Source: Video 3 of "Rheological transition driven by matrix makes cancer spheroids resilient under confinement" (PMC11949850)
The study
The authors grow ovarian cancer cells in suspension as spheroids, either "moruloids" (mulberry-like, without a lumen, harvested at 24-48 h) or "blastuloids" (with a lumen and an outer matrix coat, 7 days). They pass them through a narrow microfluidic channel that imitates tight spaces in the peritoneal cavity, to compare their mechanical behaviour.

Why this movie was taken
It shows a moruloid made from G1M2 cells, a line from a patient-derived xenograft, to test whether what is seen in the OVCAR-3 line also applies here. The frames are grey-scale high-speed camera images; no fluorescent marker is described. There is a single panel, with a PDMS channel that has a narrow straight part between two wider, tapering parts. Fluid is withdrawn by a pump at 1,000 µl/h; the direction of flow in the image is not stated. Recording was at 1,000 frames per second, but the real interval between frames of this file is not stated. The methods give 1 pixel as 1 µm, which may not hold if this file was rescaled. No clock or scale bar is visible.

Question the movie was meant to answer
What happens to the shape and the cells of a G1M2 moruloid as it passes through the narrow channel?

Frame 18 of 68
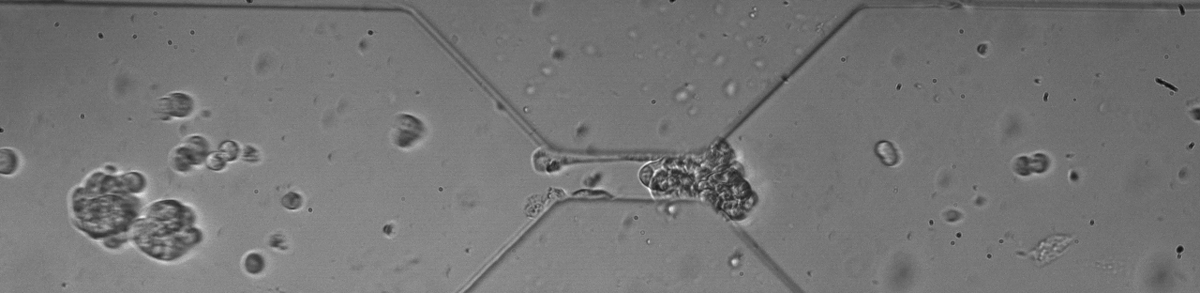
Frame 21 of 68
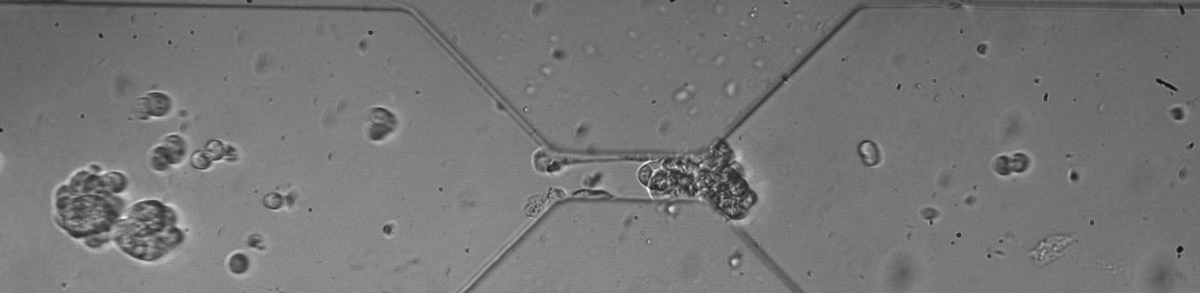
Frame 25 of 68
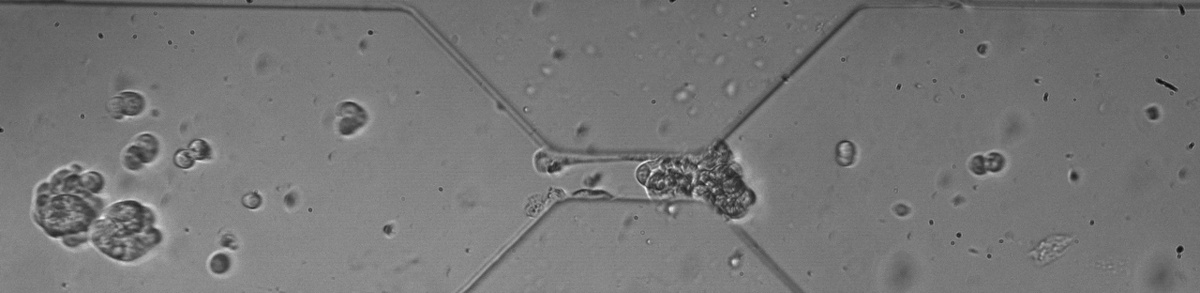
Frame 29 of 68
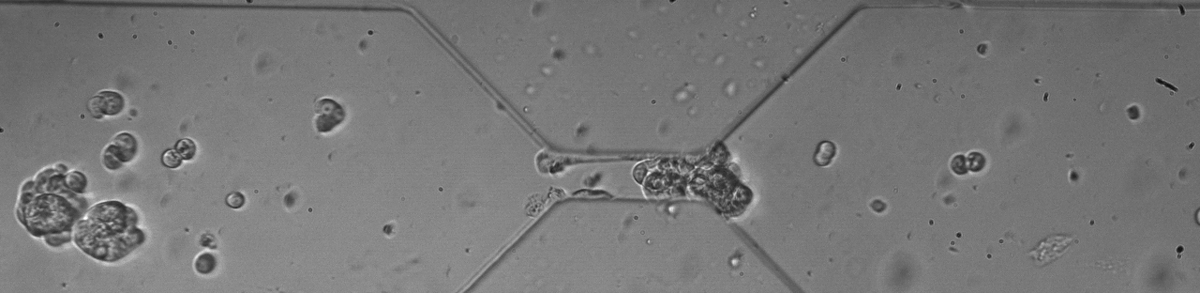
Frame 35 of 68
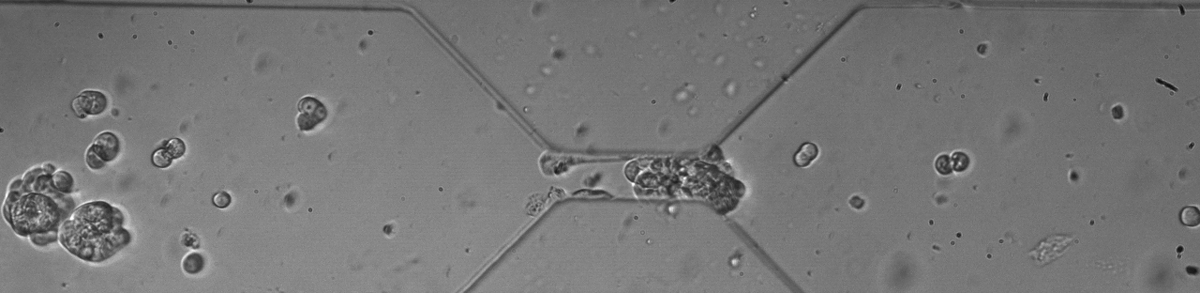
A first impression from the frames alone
The moruloid speeds up while the surrounding flow falls, then the flow overshoots when it is released. Seen: the plug's creep accelerates over about frames 25-41 while free cells on both sides slow to about a fifth of their starting pace. After exit, downstream cells briefly take about three times their initial steps and then settle near twice. Established: a fixed-rate pump with compliant tubing or PDMS stores pressure when resistance rises. Inference: the gathered cells close the leak paths, so a better seal raises the driving suction. A cluster's own deformation would then set the force that pulls it through, and entry would be a self-sealing instability rather than creep under constant load.

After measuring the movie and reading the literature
Cell cluster plugs a channel, then speeds through
In one movie, a clump of ovarian cancer cells sucked into a narrow channel speeds up while the flow around it falls to about a fifth and then surges on release, but whether the closing leak causes the speed-up was not tested, and one other clump with usable flow markers sped up without any fall in flow.

What cannot be settled comes first: nobody measured pressure, the gap cannot be seen in depth, and there is one passage. The cause of the acceleration is untested.

What is seen is solid. A clump of ovarian cancer cells sits partly inside a narrow channel, with loose cells drifting in both chambers. These move about 6 pixels per frame, slow together to about a fifth by frames 38-39, surge to about three times the start as the clump leaves, and settle near twice it. The clump speeds up from 0.4 to 3 pixels per frame by frame 38 and 10-11 by frame 43, starting as the flow starts to fall. Reference marks do not move and no frames repeat. A single cell squeezing past gives a one-frame dip on both sides, so the tracers respond to blockage.

If the clump fills the channel at frame 43, about 98% of the fluid first leaks past and the share falls steadily. That calibration is an assumption, and a rough area ratio disagrees with it.

Is the closing leak the motor? Late acceleration occurs in 3 of 3 other jammed clumps (Videos 1, 2, 5). In the only one where flow could be tested, Video 5, flow rises with the clump. A linear estimate allows the pressure to rise 1.4-fold, or three-fold at most, against 8- to 25-fold in speed. This favours softening or yielding at the entrance as the main cause, at about 55%.

Several results go the other way. In Video 5 the leak's share may fall too, on a weak track. In Video 1 a faint particle slows early, as early sealing would predict. Videos 2 and 5 show pulsing, so suction is not steady. A yielding clump could amplify a small pressure gain. Self-sealing therefore stays possible.

Pump wander alone is a poor fit to the five-fold fall: Video 4, in the same chip, ranges from about 8.6 to 16. A dip during a cluster's transit appears in 2 of 2 movies without a long jam (Videos 4, 6), a clear overshoot in only 1 of 2 (Video 4). The simple storage model returns too little volume, about 4%.

In the text and figures examined (Figs 1, 2, S2, S3) the paper reports shape, entry time, internal motion and damage, not surrounding flow. Figs 3-5, S1 and S4-S8 were not opened before the call limit. A spheroid aspiration chip already showed that sealing shifts pressure onto the channel and discarded leaky spheroids. What remains is one frame-by-frame case, and a caution that a fixed pump rate did not give fixed flow here. Pressure on both sides over many passages would decide it.

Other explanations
1. Self-sealing feedback as the main driver (first reader), about 20%. For: simultaneous onset; overshoot; possible leak closure in V5 and V1. Against: V5 has no fall in total flow (1 of 1 testable); pressure gain bounded at 1.4-3x unless the clump yields.
2. Pump suction rising or pulsing by itself, about 15%. For: fixed-rate withdrawal, pulsing in V5 and V2, free flow in V4 wandering about 10.6-16 without a jam, right-side flow in V6 dipping to 3.5 near frame 24 without a jam. Against: V4 shows no five-fold fall (minimum about 8.6, with a cluster in the throat); changes in the main movie follow plug position; only 4% of missing volume returns quickly.
3. Release of an adhesion or wall slip, about 10%. For: wall-stuck material near x 530-560 moves as the plug passes. Against: front, middle and rear accelerate smoothly together. Not excluded.
4. Overshoot as tracking error: rejected; seen in both chambers, in single-cell tracks and the kymograph.

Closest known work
Nearest opened: PMC10045894 (Boot et al.). Same: spheroids that seal channels stop the flow and shift pressure from tubing to channel (simulated about 50 to 300 Pa, all open against all but one clogged); leaking spheroids show clear flow and are discarded. Differs: set hydrostatic pressure, slow creep, no sealing followed during entry, no release surge. What is left as new: frame-by-frame fall of surrounding flow while one moruloid enters, and a surge on release (n = 1 passage).
PMC7281095 (opened): compliance in syringe-driven flow delays transients; no cells plugging.
PMC9072532 (opened): droplet model of single-cell entry under prescribed pressure.
PMC8032800 (abstract only): pressure difference recorded as microcapsules pass a constriction.
PMC4657056 (abstract only): microgel entry under applied pressure.
PMC11949850 (source, passages read): no such analysis found.

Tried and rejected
PDMS wall shift as a pressure gauge: nothing above about 0.1 px in tested chamber walls, with no positive control, so not evidence against pressure; the throat-wall signal at frames 40-50 is the plug's own image. Threshold segmentation of plug edges merged with debris. One-compliance fixed-rate pump model: does not fit the volume balance. Geometric area ratio (about 8, from rough wall positions) disagrees with the 4.6 used; fast mid-depth tracers may explain it, unverified, so leak shares are rough. Weak tracks: V1 sliver (minimum score 0.23), V5 front (0.19), V5 big right tracer (0.19), V5 throat particle (0.29). V5 rear track lost the plug after about frame 301 of the kept frames. V2 was sampled on a pulsing plug.

